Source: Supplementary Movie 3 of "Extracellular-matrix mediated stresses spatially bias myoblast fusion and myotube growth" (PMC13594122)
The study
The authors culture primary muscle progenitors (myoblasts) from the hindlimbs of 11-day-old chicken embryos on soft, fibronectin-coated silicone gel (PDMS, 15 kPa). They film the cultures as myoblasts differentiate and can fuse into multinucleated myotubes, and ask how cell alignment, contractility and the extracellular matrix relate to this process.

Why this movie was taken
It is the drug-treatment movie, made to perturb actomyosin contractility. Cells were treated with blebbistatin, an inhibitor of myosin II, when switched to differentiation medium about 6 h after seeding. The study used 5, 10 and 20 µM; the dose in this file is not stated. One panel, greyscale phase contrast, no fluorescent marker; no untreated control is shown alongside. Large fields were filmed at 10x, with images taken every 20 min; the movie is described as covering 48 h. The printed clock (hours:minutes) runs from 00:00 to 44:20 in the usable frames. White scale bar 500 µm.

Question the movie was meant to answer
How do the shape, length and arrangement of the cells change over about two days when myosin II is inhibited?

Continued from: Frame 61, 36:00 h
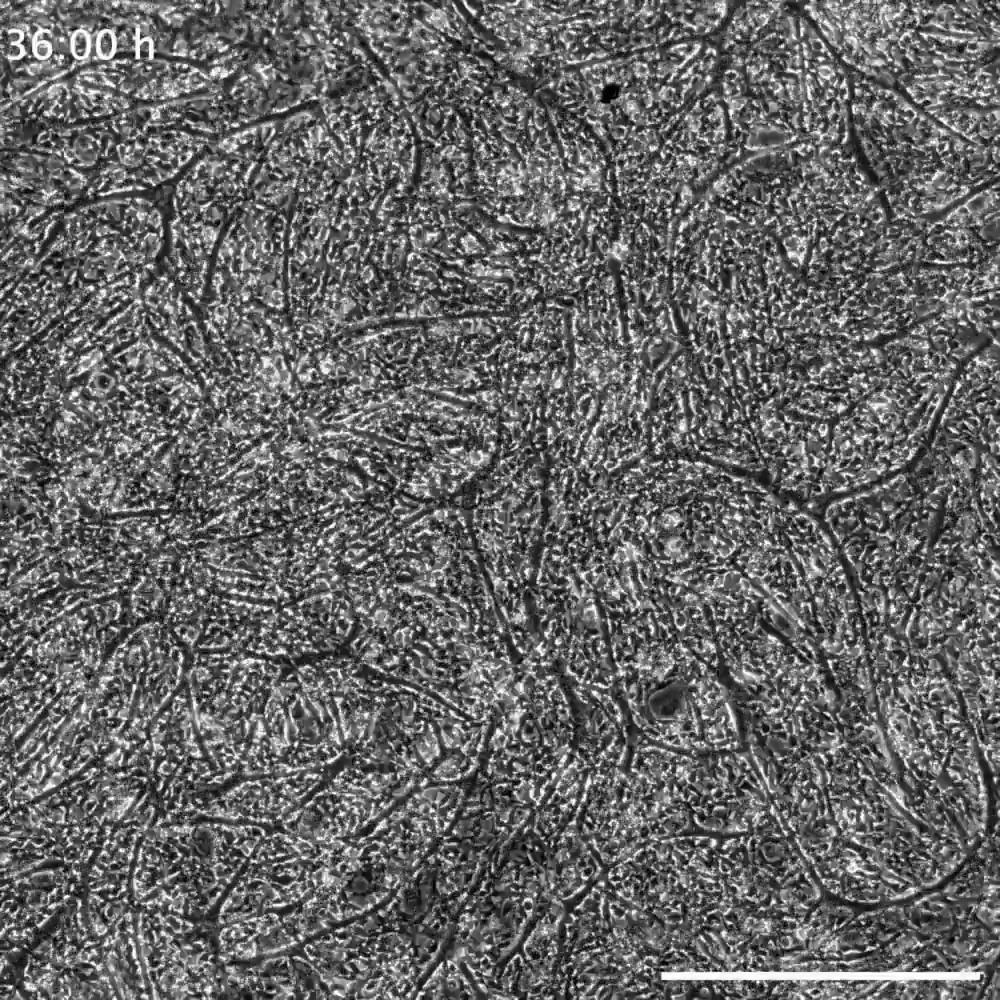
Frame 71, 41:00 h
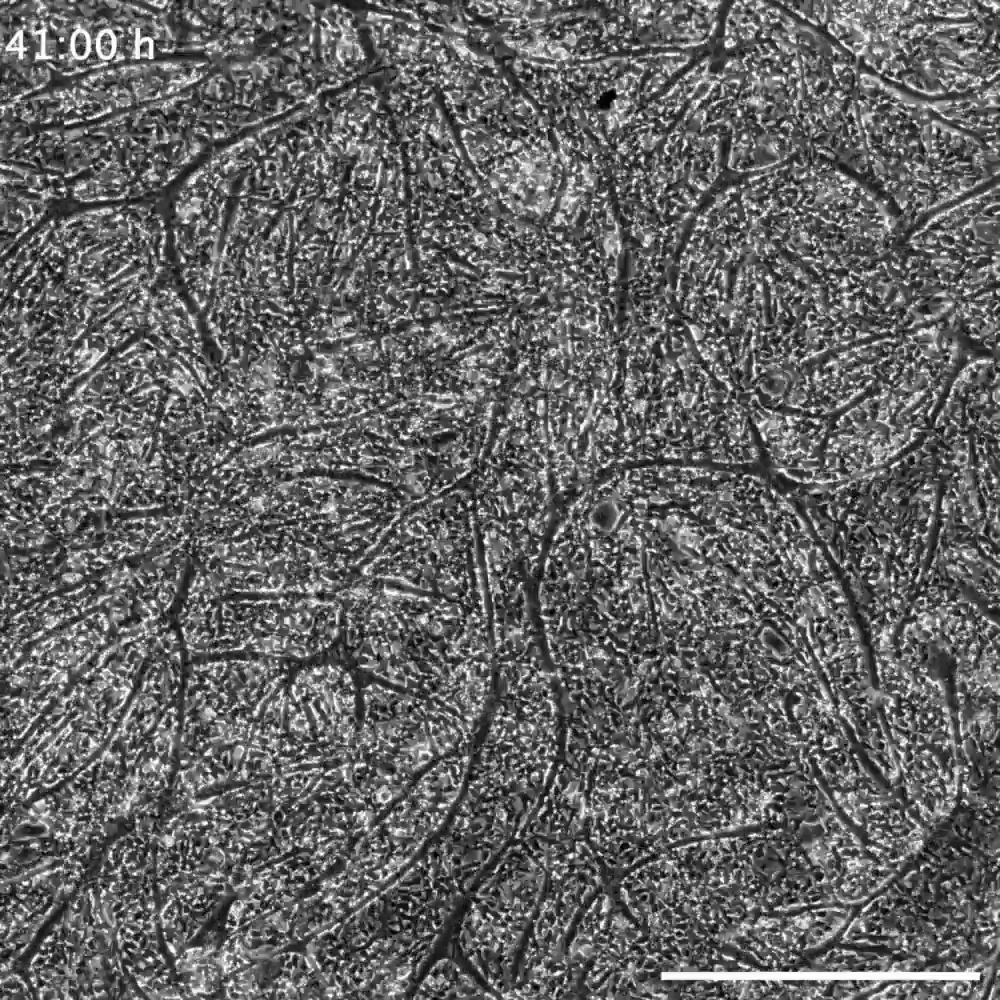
The early myotubes are joining into a sparse branched network, but part of it is lost in a wave. Left of the Y, an arm extends and meets a descending central strand, giving a curved path of roughly 1 mm by 41:00. The upper-left junction thickens and lengthens an arm, as expected from continued recruitment and tube-to-tube fusion, though contact alone could look similar.

In the lower right, an H-shaped set of linked strands turns phase-bright step by step. The right limb and cross-link brighten by 36:40, the foot of the left limb by 37:00, and the brightness then climbs that limb until 38:00, roughly 500 µm along the strands in about 80 minutes. The right side has already gone by 38:00 and the last upper part by 39:00, leaving short cells. This was probably myotube death or collapse and detachment. Passage across the link suggests injury spreading through shared cytoplasm, or one collapsing strand pulling the next loose; it does not prove fusion. The adjoining curved strand outlasts it, so the 700 µm path seen at 36:00 was probably not one syncytium.

Neighbouring cells remain attached, arguing against sheet-wide failure. Fragile junctions, residual contraction or drug-related stress could contribute; the cause is unknown. The surviving tubes still lack a common axis.

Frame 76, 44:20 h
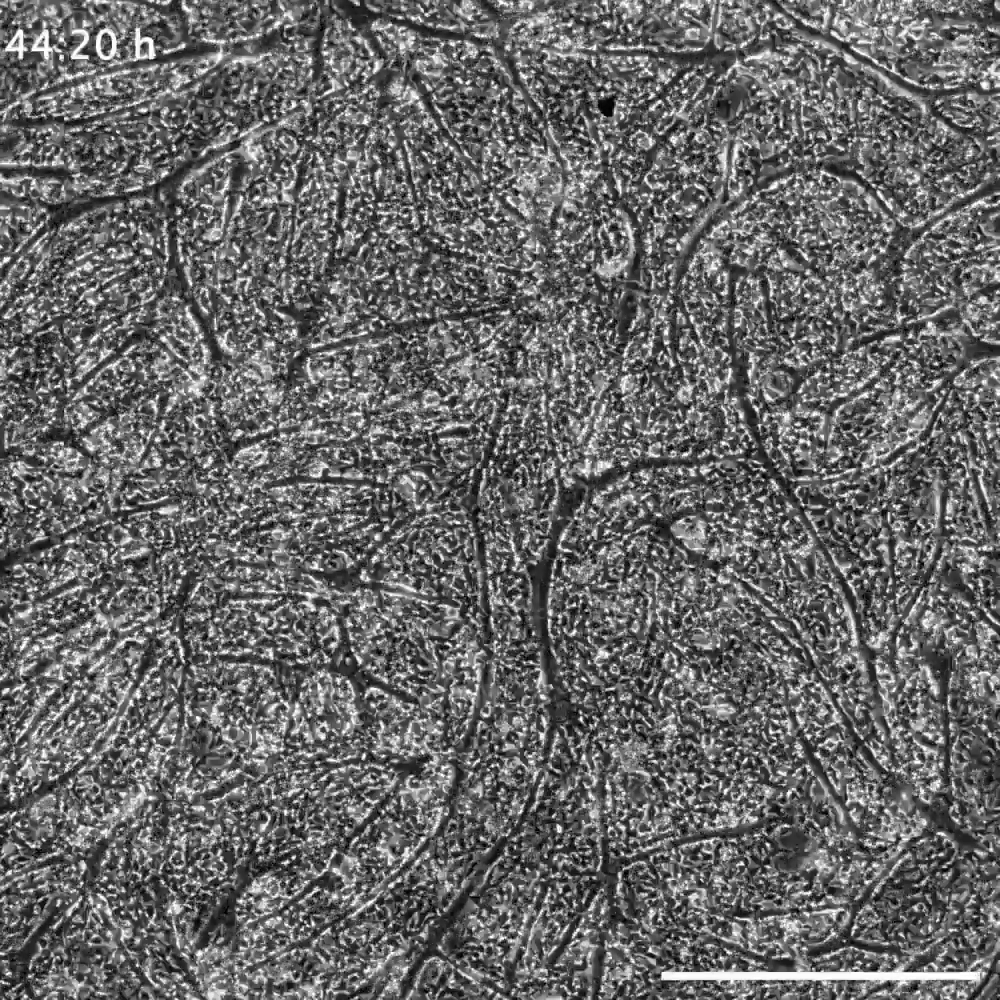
The early myotubes are now reshaping their network more than enlarging it, joining at some places and parting at others. The upper arm of the Y loses its link to the arc above it by about 41:40. By about 43:20 it runs almost straight up, in line with the descending arm, as a smooth path of roughly 800 µm. Its new upper part follows short strands that already lay inside the arc at 41:00, so the arm has probably joined them end to end; residual tension may have helped to straighten it. The broad junction slims, and the side arm narrows where it meets this path. Meanwhile the arc closes a gap at its crown and becomes continuous by 42:40, probably by end-to-end joining too.

Because a link can separate cleanly, some apparent branches were probably adhesions without shared cytoplasm. The upper-left junction's right arm also thins, so growth is not uniform.

By 44 hours, myotube-like cells have formed despite myosin II inhibition, but they remain branched, curved and without a common axis among many short cells. In the study's untreated culture at this clock time, long cells lie parallel in bands several hundred micrometres wide, with local alignment about twice as strong. That points to the drug, but starting density differs, so its share in the disorder is not measured.

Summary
Myoblasts crawl, align with neighbours and fuse into myotubes. Myosin II normally tensions them, retracts their tails and loads the matrix. Here, with myosin II inhibited, a dense sheet of short spindles began with local alignment in patches of up to a few hundred micrometres (00:00). By 06:00–12:20 the cells looked stubbier, nearly closed the sheet and were less aligned. Until about 23:00 cells kept changing places and short files came and went, but local directions drifted only slowly: over about 80 µm they correlated at 0.70 with the start at 12:20 and 0.56 at 23:00. Crowding probably preserved direction, while weak pulling did not strengthen it.

From about 25–26 h, long smooth cells appeared, reaching 100–250 µm by 28:20 and 200–300 µm by 30:00. These are probably early myotubes, though nuclei and membrane fusion cannot be seen. By 36:00 they thickened and met at wide angles, forming branches. One linked group was lost in sequence between 36:40 and 39:00, while other links joined or parted. At 44:20 long, curved, branched tubes crossed a sheet still full of short cells.

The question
Cells shortened and lost about a quarter of their local alignment (00:00 versus 12:20), then a subset elongated from about 25 h (28:20, 36:00), ending as branched paths of up to about 1 mm (41:00, 44:20). Some neighbouring tubes run parallel, notably in the lower left at 44:20, but no common axis spans the field. Elongation therefore did not require sheet-wide alignment here. Short cells are hard to measure in the packed sheet, and a continuous path need not be one cell. In the study's untreated culture, alignment rose strongly from about 19 to 38 h, and long cells filled parallel bands several hundred micrometres wide; at about 44 h its local alignment was roughly twice that seen here. This suggests that myosin II activity helps cells extend local order. The untreated culture began much sparser, and without a stated dose or myosin readout the drug's share in curvature and branching is not measured.

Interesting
Local direction outlived the arrangement of the cells. By 36:00 strands typically lay 27° from the direction their patch had at 23:00, against 45° by chance. Tubes may inherit direction from the sheet, or from matrix laid down along it. I am fairly sure of the persistence, unsure of its carrier. Imaging fibronectin while tracking cells would test this.

An H-shaped set of strands turned phase-bright from its right limb and cross-link to its left limb, over about 80 minutes, then vanished (36:40–39:00). Injury may spread through shared cytoplasm, or one collapsing strand may pull the next loose. The sequence is clear, the cause uncertain. Calcium and death reporters, dye transfer across junctions and traction imaging could separate these.

Elongation began only after about a day. Untreated cells also became long and parallel between roughly 23 and 38 h, so a normal differentiation schedule is plausible, though the clocks may not start at the same stage. A drug delay, or recovery as light-sensitive blebbistatin (PMC4886532) lost activity, is not excluded. Density-matched untreated cultures, a photostable analogue, and timed myogenin and myosin heavy chain staining would help.

